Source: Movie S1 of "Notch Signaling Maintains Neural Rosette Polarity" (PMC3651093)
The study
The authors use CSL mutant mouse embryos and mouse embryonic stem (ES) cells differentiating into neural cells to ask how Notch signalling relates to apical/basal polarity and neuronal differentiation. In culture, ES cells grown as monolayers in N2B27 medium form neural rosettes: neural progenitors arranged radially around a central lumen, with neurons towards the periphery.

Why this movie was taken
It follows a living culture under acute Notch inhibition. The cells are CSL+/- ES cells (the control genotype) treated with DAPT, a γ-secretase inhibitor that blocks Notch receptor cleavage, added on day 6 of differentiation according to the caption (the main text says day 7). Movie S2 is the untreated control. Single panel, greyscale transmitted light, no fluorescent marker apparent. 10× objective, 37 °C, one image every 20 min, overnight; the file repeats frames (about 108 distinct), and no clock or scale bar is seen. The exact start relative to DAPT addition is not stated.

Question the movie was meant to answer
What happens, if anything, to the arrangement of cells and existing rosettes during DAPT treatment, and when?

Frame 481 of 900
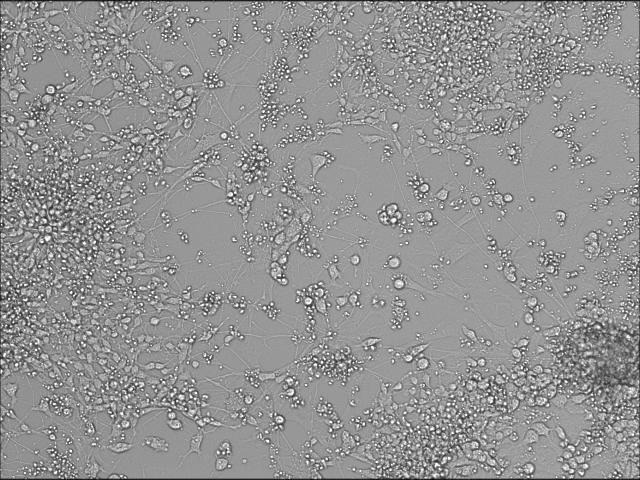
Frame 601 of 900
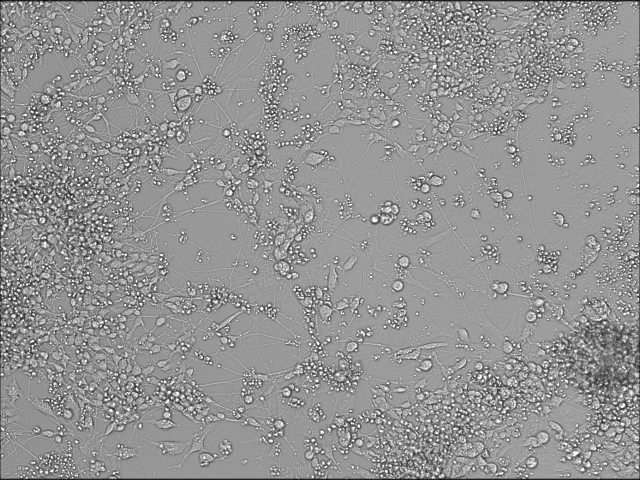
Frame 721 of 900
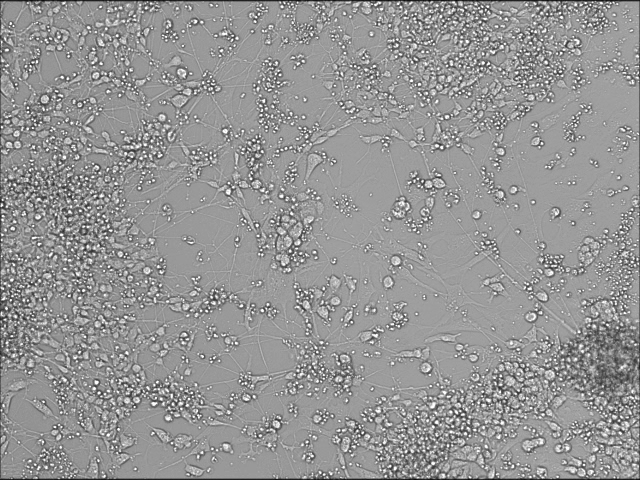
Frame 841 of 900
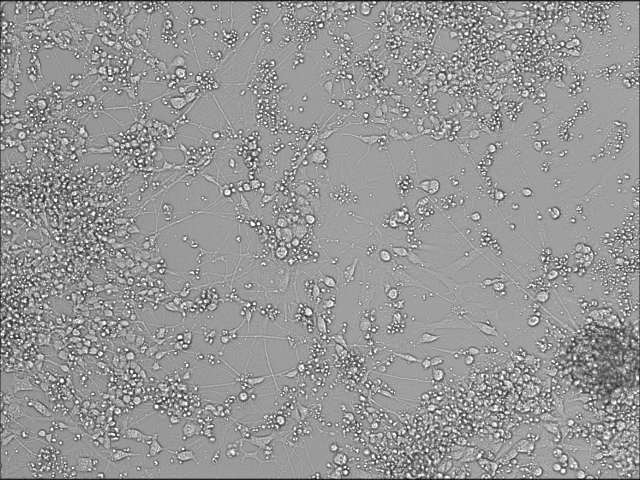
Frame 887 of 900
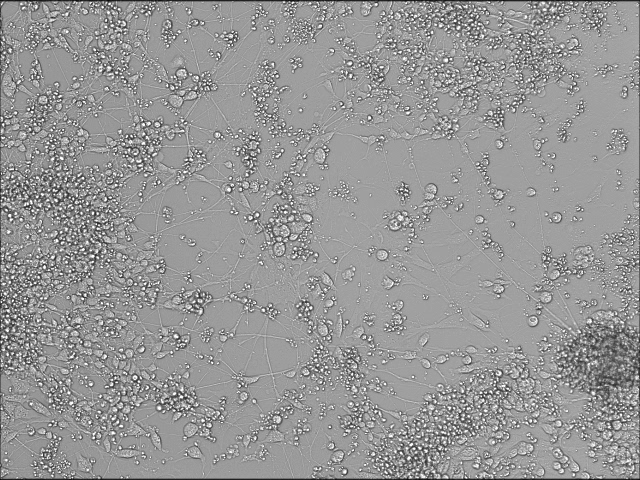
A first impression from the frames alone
The rosette fails at its apical centre, after rounded cells gather there, and leaves a lasting opening. The frames and notes show rounded cells collecting at the meeting point for several hours (about frames 421-481). The radial fan then thins (to about 571), and bare ground opens at or beside the centre by frame 601 and persists to the end. Fading of order by outward drift of neurons would not need the centre to fail first. Established knowledge: rosette progenitors are held by apical junctions and divide near the lumen. Inference: loss of Notch may first affect the apical ring through junction release, stalled apical mitosis or local death. The order of events (rounded cells, thinning, hole) is the informative part, and the untreated movie reportedly shows no such opening. The background predicts some disruption but not where it starts.

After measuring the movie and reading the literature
Notch-blocked rosettes hollow out into craters
In the one Notch-blocked culture filmed, both recognisable rosettes (2 of 2, against 0 of 4 untreated) lose their radial pattern and open into a small bare patch at or beside the old centre, as in the "craters" the authors already report; a gathering of rounded cells at the centre as the first step is not supported.

Neural rosettes are wheels of progenitors whose inner ends meet at a small lumen. The first reader proposed that under DAPT the wheel fails at its hub, after rounded cells gather there.

Two tests go against that sequence. Large round cells sit at the main centre from the first frame, and at frames 421-481 they only return to that level; untreated rosette centres carry them too. In the main rosette the western flank thins before the centre at every threshold tried, image 35 against 45 at 70% of baseline, while the fan shifts to the right. At its last convergence point, texture never stays below 70%. No marker for junctions, division or death exists in the movie, so none of the proposed mechanisms can be tested.

The opening itself is real. The film holds 60 distinct images, about 20 h, with about 1 px drift. Bare ground crossed by in-focus neurites appears beside and over the old centre and persists. A second rosette, not reported by the first reader, opens too, with a clear hole from frame 721. Thus 2 of 2 recognisable rosettes in the one DAPT field open, against 0 of 4 in the one control field. Both centres rank in the lowest 1-2% of texture change among large-colony sites. The second rosette opened at or near its centre, but the exact starting point depends on a 3-5 px choice of centre, and I placed one of these points after seeing the hole.

Several results limit this. The control is denser and its rosettes also lose radial order. Thinning occurs elsewhere in DAPT colonies, 4.5% of sites against 0.2% in control. Order loss and thinning coincide within the method's error, so neither can be called first; the second rosette's order index is noisy. Outward flow was no clearer than in a control rosette.

The best explanation is the crater already described in the source: breakdown within 15 h and 'rings of cells ... resembling craters', with apical markers lost in Figs 4, 7, S6, S13 and S14, though not every DAPT panel has an empty centre. Breaching of the apical wall after Notch blockade is known in chick, and DAPT removed human rosettes without added death. Junction loss and withdrawal remain inferences here.

The finding is therefore the published crater seen live. What is left as new is a one-sided start in one rosette of two, too little to build on without marked junctions and more films.

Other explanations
1. General thinning and clumping in a sparser culture, about 20% as main cause. For: thinning also occurs away from rosettes; 4.5% of large-colony sites fall below 0.7 of early texture in DAPT vs 0.2% in control, 7.5% vs 1.1% of all dense area below 0.45. Against: both rosette centres rank in the lowest ~1-2%. A density-matched control is missing.
2. First reader's order, failure at the apical centre after rounded cells gather (stalled mitosis), about 5%. For: the second rosette opens at or near its centre. Against: round cells are present from the start and in controls; the main rosette's flank thins first.
3. Local death at the centre, about 10%. For: bright round bodies sit near the main centre at frames ~466-601 and round cells are gone when it is bare. Against: no obvious debris burst; DAPT removed rosettes without reduced viability in human ES-derived aggregates. No death marker, so untested here.
4. Focus or repeated-frame artefact, <3%: openings persist across sharp and soft images and one image per interval was used.

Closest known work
PMC3651093 (source, opened): same cells, drug and time, same crater end state; lacks the local sequence.
PMC3224699 (opened, passages): DAPT removed rosettes from human ES-derived neural aggregates without loss of viability; no live opening described.
PMC5945229 (opened, passages): Notch blockade in chick neural tube causes junction loss before apical constriction and breaches in the ventricular wall; same principle, different tissue and slower.
PMC4608579 and PMC7593581: seen in search results only, not opened.
Left as new: only that in one rosette the flank visibly thinned before the old centre; n = 1, and the other rosette differs.

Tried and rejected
Strict bare-ground threshold (0.35): missed most of the opening because neurites and stray cells cross it. Flow analysis: weakly outward in DAPT but also in a control, decides nothing. Rounded-cell gathering: rejected against frame 1 and control centres. 'Order is lost hours before the hole' (my first draft): withdrawn, since flank thinning and order loss coincide and the second rosette's order index is noisy. Exact starting point in the second rosette: not robust to moving the centre by 3-5 px. Could not be run: junction, mitosis or death markers; density-matched control; second DAPT movie. Literature searches for a live account of rosette craters found none beyond the source, limited to titles and abstracts.

